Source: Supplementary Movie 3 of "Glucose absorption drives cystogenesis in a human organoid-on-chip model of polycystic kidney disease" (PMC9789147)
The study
The authors grow kidney organoids from human stem cells lacking PKD1 or PKD2, place them in microfluidic channels, and test how fluid flow and exposure to culture medium affect the organoids and their fluid-filled cysts.

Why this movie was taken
It shows a comparison condition without pumped flow, called "diffusive static". A WTC11 PKD2-/- organoid (human iPS cell line, male) sits in a coated channel joined by wide tubing to an open reservoir of 25 mL of culture medium, so that small molecules can diffuse in. Other movies show a static channel without this diffusion and a channel under flow. Single panel, phase contrast, no fluorescent marker. PKD organoids in this system have cystic and non-cystic compartments; nothing is labelled in the frames. The printed clock runs from 00:00 to 12:00 hr, 145 frames, about 5 min apart. Scale bar 200 µm.

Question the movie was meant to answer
What happens to the size and shape of the different parts of a PKD2-/- organoid over 12 h in this condition, if anything?

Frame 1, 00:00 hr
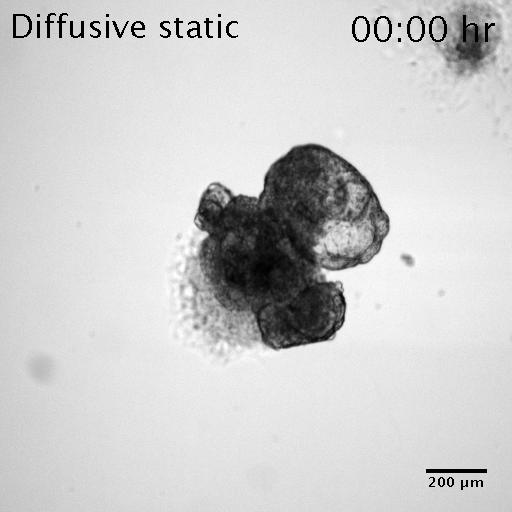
This PKD2-/- organoid is a self-organised cluster of kidney tissue, in which tubule epithelium normally surrounds narrow lumens and moves ions, glucose and water across its wall. PKD2 encodes polycystin-2, a cation channel of the primary cilium and endoplasmic reticulum. Without it, tubules are prone to balloon into cysts, which enlarge when solute transport draws water into the lumen and the wall stretches or adds cells. Pumped flow brings both shear and a large supply of solutes. Here the open reservoir supplies solutes by diffusion without pumping, so the experiment asks whether access to medium is enough to change the cystic and non-cystic parts.

At the start, the organoid already has distinct compartments. A dense core, too thick to pass much light, probably holds packed tubules and stroma. Joined to it is a large lobe roughly 400 µm across, whose smooth, sharp border and translucent pocket suggest an epithelial wall around fluid, making it the best candidate cyst; its darker half could be thicker tissue or wall seen face-on. A small, clear-walled vesicle buds from the opposite side of the core, and a second, darker lobe with a defined rim may be tubular or an early cyst. The grainy apron beside the core is probably stromal-like cells spreading on the coated channel floor. One frame cannot show whether any lumen is filling.

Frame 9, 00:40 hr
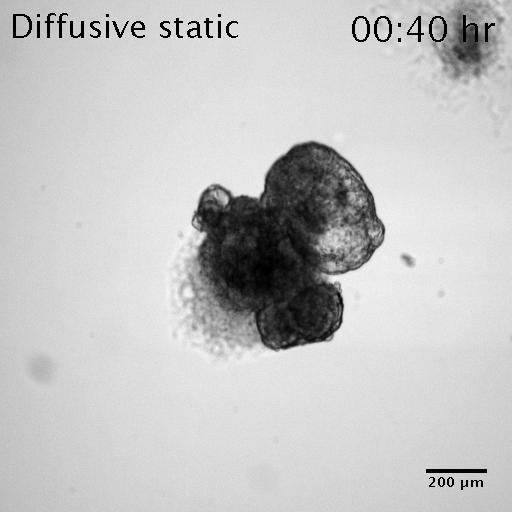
The large lobe is reshaping its wall rather than clearly growing. Its creased, angular outer side smooths into an even curve over the 40 minutes. The lobe lengthens by roughly 25 µm while its outermost bulge draws back about 15 µm and narrows to a small nub. Forty minutes is too short for cell division to explain this. Slight filling of the lumen could be pulling slack folds out of the epithelium, or actomyosin tension could be rounding the wall around a nearly constant volume. The translucent pocket turns greyer and less sharply bounded, which argues against simple inflation; tissue may have shifted across it, or the lobe may have tilted.

The small vesicle becomes rounder and clearer, and the darker lobe resolves into two rounded parts with a sharper cleft, so smoothing is not confined to the candidate cyst. The dense core and its apron keep about the same extent.

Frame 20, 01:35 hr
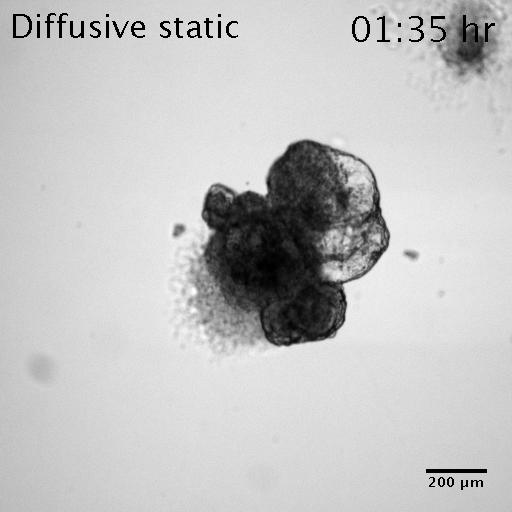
The large lobe now behaves more like a cyst: fluid is probably gathering beneath its outer wall. Its projected outline stays flat until about 01:05, then gains roughly 12% by 01:35. A clear band opens along the upper outer side, faintly from about 01:10 and more quickly after 01:15, behind a thin, continuous rim. The lobe also extends about 25 µm toward the lower lobe, closing most of the gap between them. Solute-driven water entry and stretching of existing epithelium could work at this speed; proliferation alone could not. Denser tissue pulling away from the wall could add to the clearing, but would not by itself enlarge the outline.

The former nub broadens into the lower bulge while a crease deepens above it, suggesting a septum, a fold or two adjoining chambers. The 00:40 greying therefore no longer argues strongly against filling.

The core shifts roughly 20 µm away from its apron, so rolling or contraction could account for part of the change. The small vesicle darkens and narrows, through turning or fluid loss, so clearing is not uniform across compartments.

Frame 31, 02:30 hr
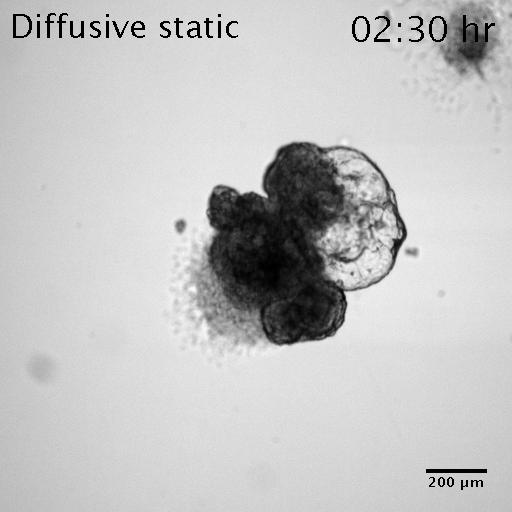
The candidate cyst is now inflating, most likely because its epithelium is moving solute into the lumen and water is following. Its outer wall advances about 50 µm in 55 minutes and its lower border about 25 µm, while the lower lobe stays in place and the core shifts only about 15 µm. Rolling or bulk drift therefore cannot account for most of the expansion, which strengthens the filling explanation over simple rearrangement.

The outer crease flattens progressively, largely by 02:10, and the two bulges merge into one dome. This favours a slack fold being pulled out over two fully separate chambers, although internal lines could still be partial septa or pleats. The clear region widens while the lobe's dense portion keeps roughly its size, so growth is concentrated in the thin-walled part. A thick, dark point remains at the outer tip, perhaps gathered or less compliant wall.

The small vesicle darkens further, and the lower lobe does not enlarge. Expansion is thus compartment-specific, and occurs without pumped flow.

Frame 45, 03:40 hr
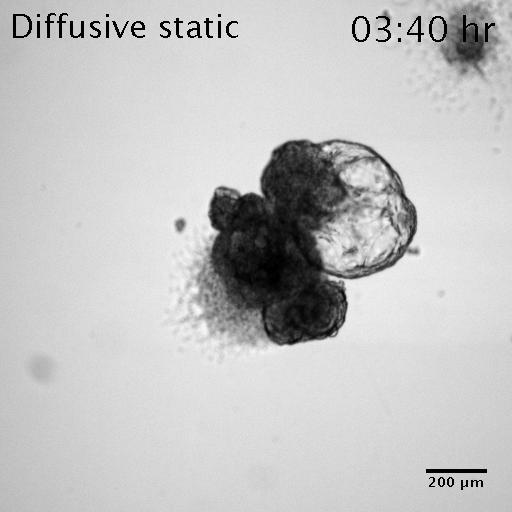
The candidate cyst keeps expanding outward, but it also swings on its attachment to the core, so the interval is not simple inflation. Its outer wall advances another 30 to 35 µm and its upper edge about 20 µm, while its lower border retreats about 40 µm from the lower lobe. The lobe's overall dimensions therefore increase only modestly. Continued fluid entry could lift and turn a thin-walled sac on a stiffer base, though contraction near its attachment could also turn it.

The thick tip blunts and spreads as it moves upward, probably because gathered epithelium is being stretched, partly because it turns out of profile. The lumen clears and two bright areas emerge, while fine lines crowd along the lower outer wall. Pleats rotating to the edge fit better than new septa.

The lower lobe stays nearly fixed in size, and the small vesicle regains a pale cap without clear growth. The dense core shifts only slightly, so expansion remains confined mainly to the cyst.

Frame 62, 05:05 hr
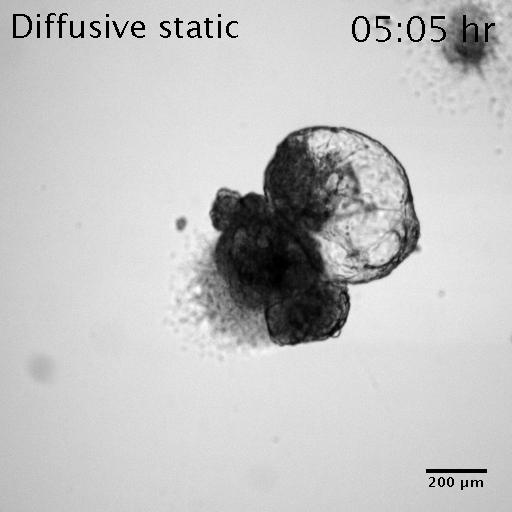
The cyst is still inflating, and tissue that had looked dense is now being drawn into its thin wall. Its upper dome advances steadily by about 45 µm and its lower border by about 15 µm, back against the lower lobe. Its outer edge moves only about 10 µm, similar to the core's shift. The cyst therefore lengthens by roughly 60 µm with little change in width, so it is growing and not merely swinging. Fluid pressure is probably stretching the most compliant wall: the upper rim becomes smooth and its fine pleats fade, while folds persist near the lower outer wall.

From about 04:20, clear windows open in the dense part of the lobe, leaving a darker cap and a patchy tongue. This revises the 02:30 view that growth spared the dense portion. Folded epithelium probably unfolds and thins there, although attached tissue sliding aside could look similar. The thick tip moves back downward, perhaps displaced by the expanding dome.

The lower lobe, small vesicle and core show no clear growth, so enlargement remains selective.

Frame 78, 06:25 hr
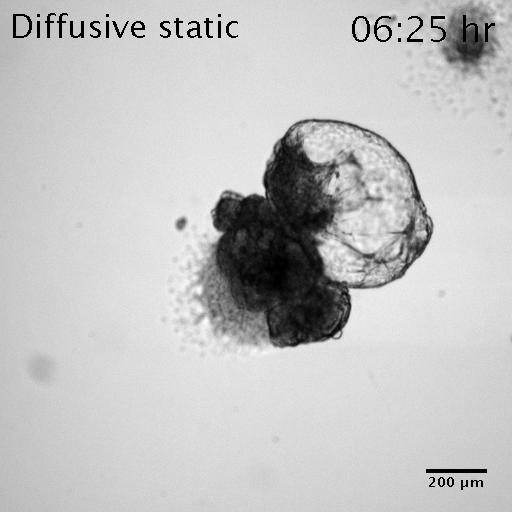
The cyst is now inflating in both directions, so fluid entry outweighs any swinging or change of shape. Its outer wall advances about 40 µm, its upper dome about 20 µm and its lower border about 15 µm, while the core shifts only about 10 µm. The projected outline gains roughly 13% in 80 minutes, too fast for cell division alone. Whether solute enters by secretion or by inward absorption from the medium cannot be told here.

The dense cap loses ground early: by 05:20 a clear pocket with a rounded edge has cut into its upper end. Fine strands later span the gap beside its frayed inner margin, which suggests attached tissue being pulled apart as well as epithelium unfolding.

The wall is not uniformly taut. The cap's outer border becomes scalloped, and creases converge on the outer tip, which opens into a pleated, more translucent bulge. Slack epithelium therefore probably remains available for further expansion. The lower lobe and small vesicle still do not enlarge.

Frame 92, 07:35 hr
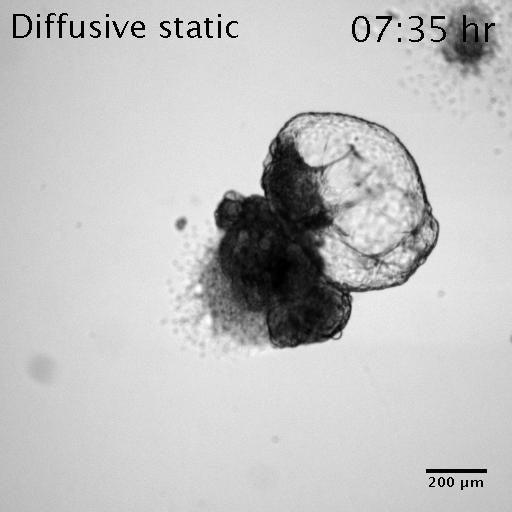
The cyst keeps filling without slowing: its projected outline gains about 12% in 70 minutes, close to 10% per hour and matching the pace since 03:40. The upper dome advances about 25 µm, the outer tip about 20 µm and the lower border about 10 µm, while the core shifts less than 10 µm. A steady outline gain on an ever larger sac implies that fluid entry is holding up or rising, if its height grows in proportion. Wall tension has therefore not yet become a clear brake, perhaps because folds are still being used up.

The epithelium is drawing on those folds. Strands beside the dense cap shorten and thin, mostly by 07:10, leaving the cap narrower, and many fine pleats near the lower outer wall fade. Two curved lines persist, one running from the cap to a dark point in the upper lumen and the other crossing the lower part. Their lasting, stretched shape makes partial septa or tethered ridges more plausible than the 03:40 note allowed.

The small vesicle's clear cap sharpens without clear growth, and the lower lobe stays the same size.

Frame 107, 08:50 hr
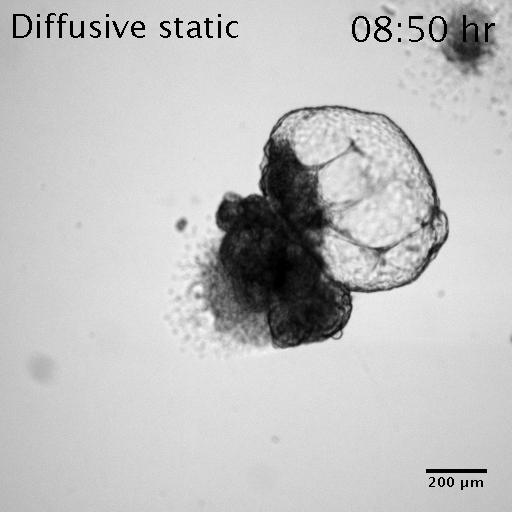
The cyst keeps taking in fluid at a steady pace: its projected outline gains roughly 12% in 75 minutes, about 9% per hour. Its outer tip advances about 30 µm and its upper dome about 20 µm, while the lower border, core and lower lobe barely move.

Pressure is now probably being carried by stiffer lines in the epithelium. The lower curved line pulls into nearly straight arms meeting at a sharp corner, the upper one also straightens, and the small pleats around them fade progressively. Straight segments meeting at a point suggest a structure under tension, which favours tethered ridges or partial septa over slack folds. The outer tip narrows at its base, where one arm meets the wall, and stands out as a small pouch, as if the ridge restrains the wall there.

The dense cap narrows slightly but its outer border stays scalloped, so some slack remains. The small vesicle's clear cap dims without growth.

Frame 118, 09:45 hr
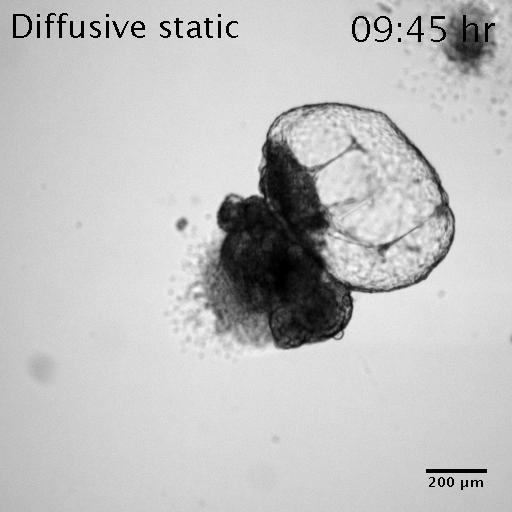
The cyst is still filling, but more slowly: its projected outline gains roughly 5% in 55 minutes. The outer wall advances about 20 to 25 µm and the upper dome less than 10 µm, while the lower border and lower lobe barely move and the core shifts only about 5 µm.

Incoming fluid is probably being accommodated by the last slack epithelium at the outer tip. The small pouch there opens progressively and, mostly by 09:25, blends into a smooth lower bulge, so it was gathered wall rather than a separate chamber. One notch remains, exactly where the lower ridge meets the wall, which strengthens the idea that this ridge tethers the wall while the epithelium on either side bulges. The ridge's arm to the notch becomes straighter and finer, and the small branch below its corner fades.

The dense cap's inner edge straightens and its outer scallops soften slightly, consistent with rising tension. Slower growth may reflect that stiffening, though slower solute transport could look the same.

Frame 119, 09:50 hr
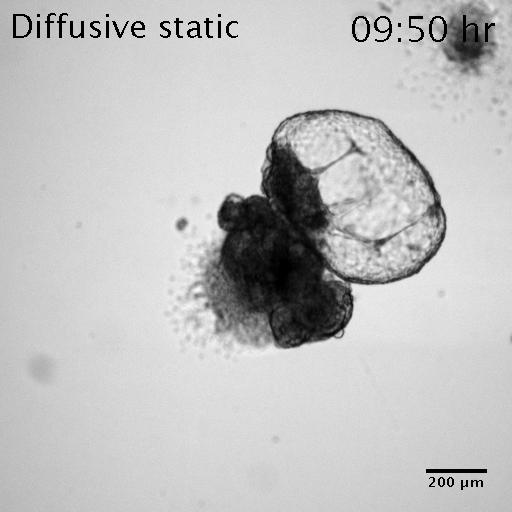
The cyst suddenly deflates, most likely because its epithelium gave way and pressurised fluid leaked out. Within five minutes its outer wall retreats about 30 µm, its lower border about 25 to 30 µm and its upper dome about 20 µm. The projected outline falls by roughly 12%, undoing more than the previous 55 minutes' gain. The core, the lower lobe and loose particles nearby stay in place, and the wall draws in from several sides, so drift, swinging or a disturbance of the medium cannot explain it. Reversed solute transport should be slower. Active contraction could help expel fluid, but would still need an exit; a change in cyst height could mimic part of the loss.

The wall recoils without collapsing: its rim looks slightly thicker and the scallops beside the dense cap deepen a little, consistent with some release of tension. The lower ridge nevertheless stays nearly straight with its corner in place, so much of the load probably remains. This supports the earlier reading that the wall was under pressure. No tear or escaping jet is visible, so rupture remains an inference.

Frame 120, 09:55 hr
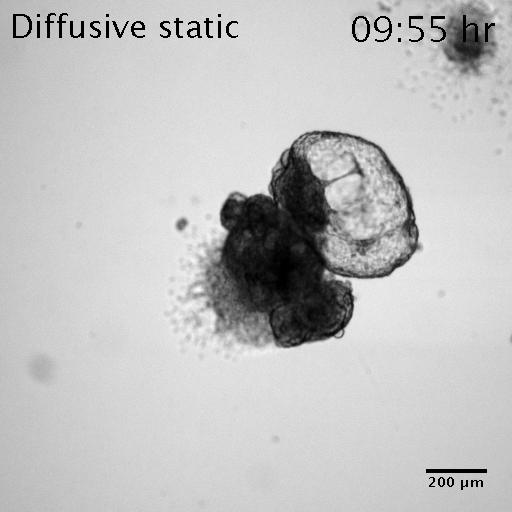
The cyst keeps emptying, and loses far more than in the previous five minutes, so the leak inferred at 09:50 has stayed open. The first interval may have caught only its last moments, so the larger loss need not mean that the opening widened. In five minutes the outer wall draws in about 90 µm and the upper dome about 70 µm, while the lower border rises only about 20 µm. The projected outline falls by roughly 30%; if height shrinks in proportion, over 40% of the volume has gone. The core and lower lobe barely move.

The epithelium recoils as its load disappears: the rim thickens and darkens, and fine wrinkles return along the lower outer wall. The lower ridge's straight arms slacken into blurred curves, supporting its role as a tension-bearing tether. The upper ridge shortens but stays fairly straight, suggesting elastic or contractile shortening.

The wall stays continuous around the cyst, and the exit is not visible. The small tuft now at its outer edge is not extruded tissue: it is a loose particle that lay beside the organoid from the start, was covered as the cyst grew, and is partly uncovered again as the wall retreats.

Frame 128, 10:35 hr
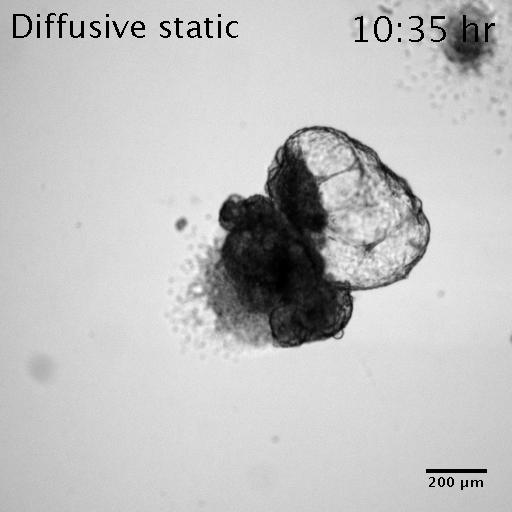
The cyst stops emptying and begins to refill, so its leak has probably resealed, or narrowed until solute-driven inflow exceeds the loss. The change is quick: the outline barely alters from 09:55 to 10:00, then rises steadily, regaining roughly 10% by 10:35. That is far less than it lost, but at about 16% per hour it outpaces the growth before the leak, as might be expected if a slack wall offers little back-pressure. The lower border advances about 35 µm, mostly by 10:15, the outer bulge about 40 µm more steadily, and the upper dome about 15 µm after 10:20. The core shifts less than 10 µm.

Refilling is uneven. The upper outer flank flattens and draws inward, its rim becoming wrinkled, while the lower chamber bulges back over the lower lobe. The flank could be contracting and pushing fluid downward, or it may simply be slack, so some early bulging may be redistribution rather than influx. The lower ridge's corner sharpens and its arms tighten again, suggesting that load is returning.

No opening is visible, so neither the exit nor its repair can be confirmed. The lower lobe and small vesicle still do not grow.

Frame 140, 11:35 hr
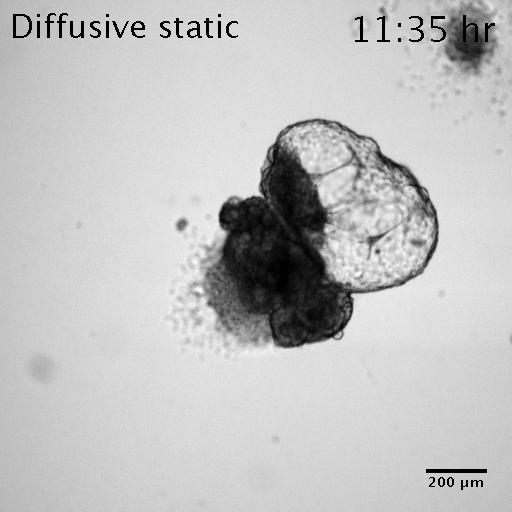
The cyst is refilling all round, so its epithelium has probably regained enough of a seal to hold fluid, and solute transport has survived the deflation. The upper dome and outer wall each advance about 20 to 25 µm, and the lower border about 10 µm, while the core and lower lobe hardly move. The projected outline gains roughly 15% in the hour. That is faster than the 9 to 10% per hour sustained before the leak, though the cyst is still only about four fifths of its peak outline. Lower back-pressure from a relaxed wall could explain the faster refill; stronger transport or a further change in cyst height could look the same.

The upper outer flank, which had flattened by 10:35, now swells outward about 30 µm, most clearly after 10:55. Because it expands without any other part of the cyst shrinking, net influx explains this hour better than redistribution between chambers. Its scalloped rim, with bulges between shallow notches, suggests slack or unevenly compliant wall rather than full pressure. The lower ridge keeps its sharp corner while the wall beyond it rounds out and its wrinkles soften, consistent with load gradually returning.

The dense cap is pushed outward about 20 µm with the wall. The small vesicle and lower lobe still do not enlarge.

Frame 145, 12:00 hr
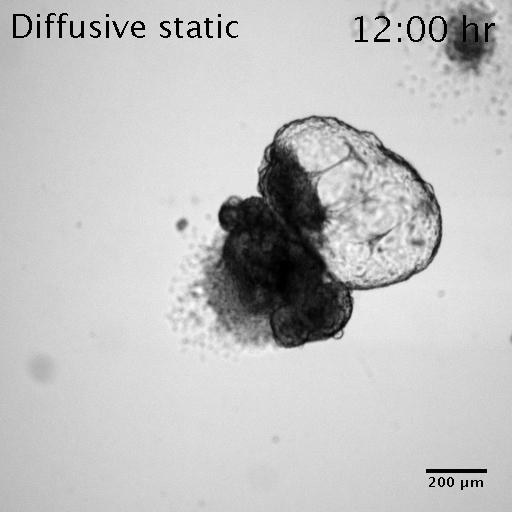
The cyst is still refilling, with its seal apparently holding, as its epithelium probably keeps moving solute into the lumen and water follows. Its upper dome and outer wall each advance about 10 µm and the upper outer flank slightly more, while the lower border lifts about 10 µm. The outline gains about 5% in 25 minutes, near 12% per hour, so filling has eased only slightly from the previous hour, with some upward swing or shape change mixed in.

The upper flank straightens and its notches become shallower, consistent with slack epithelium taking up load. The upper ridge resolves into a forked corner, whereas the lower ridge's long arm fades. The lower ridge could be flattening into the wall, or it may be leaving focus as the cyst rises.

Over the 12 hours, this cyst filled, abruptly deflated and partly recovered, ending at about four fifths of its peak outline but roughly twice its starting one. The core and lower lobe showed no comparable growth. Cyst expansion here thus needed no pumped flow, though this organoid alone cannot show that diffusing solutes drove it.

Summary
This PKD2-/- organoid joins a thin-walled cyst to denser tissue that is probably tubules and stroma. The cyst probably enlarges because its epithelium moves solute into the lumen and water follows. Outward secretion from the cells and inward uptake from the medium cannot be told apart here.

From 00:00 to about 01:05, the lobe reshaped without growing. It then inflated fastest, gaining about a third in outline by 02:30, nearly paused around 03:00, and grew steadily at 9 to 10% per hour from 03:40 to 08:50. The wall grew by pulling out pleats and, from about 04:20, probably by unfolding part of its dense side. Straight internal lines by 08:50 suggest tethers under tension.

Growth slowed modestly in the hour before 09:45. By 09:55 the cyst had abruptly shrunk, most likely through a leak, although no opening was seen. Loss had stopped by 10:00 and refilling followed at once, so the epithelium probably resealed. By 12:00 it spanned roughly 600 by 570 µm, against about 420 by 420 µm at the start, close to its 07:35 extent but below its peak. The speed favours fluid entry and wall stretching over cell division.

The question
Partly answered. The cystic compartment expanded strongly without pumped flow: its projected area doubled by about 06:50, peaked at about 2.5 times its start at 09:45, fell to about 1.6 times by 09:55 and recovered to about 2.1 times by 12:00. The lobe changed from a largely dense body to a thin-walled, mostly clear sac.

The non-cystic parts did not grow. The lower lobe kept nearly its size. The core's far side withdrew by about 60 to 70 µm in total, through compaction or turning, and the small vesicle ended smaller in outline.

The 00:00, 03:40, 07:35, 09:45, 09:55 and 12:00 frames show this. In the paper's movie of a PKD2-/- organoid in a static channel without this diffusion, the vesicles shifted about but showed no sustained growth over 12 h, which fits a need for access to medium. With one organoid in each movie, and no height or lumen tracer here, this cannot give volumes or show which solutes mattered. In a companion movie of another organoid in the diffusive condition, fluorescent glucose analogue entered the tissue, and the signal over a cyst rose from below to slightly above that of the medium. Inward uptake is therefore plausible, although cyst wall above and below the lumen adds to that signal.

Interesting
1. The cyst lost roughly 40% of its outline in ten minutes, then refilled faster than it had grown before. This could be a pressure-relief leak followed by epithelial resealing, with a slack wall offering less resistance. Hydra spheroids likewise inflate to a critical stretch, rupture, deflate and inflate again (PMC8664257). I am fairly confident of fluid loss, less so of rupture. Injected fluorescent dextran, luminal pressure measurement and live imaging of junctions and actin would test it.

2. The internal lines straightened as the cyst filled, and the lower ridge slackened during deflation, while a wall notch marked its attachment. They could be partial septa or ridges that restrain the wall and concentrate stress. I am moderately confident that they bear load; nothing shows where the wall failed. Three-dimensional imaging, followed by laser cutting of one line, would test their role.

3. Part of the lobe's dense side became clear as the cyst grew, while a dark cap remained. Folded epithelium may act as a wall reserve, so early growth needs little new membrane or division. I am moderately confident; attached tissue sliding aside could look similar. Tracking labelled cell outlines and nuclei, with proliferation blocked, would separate these.

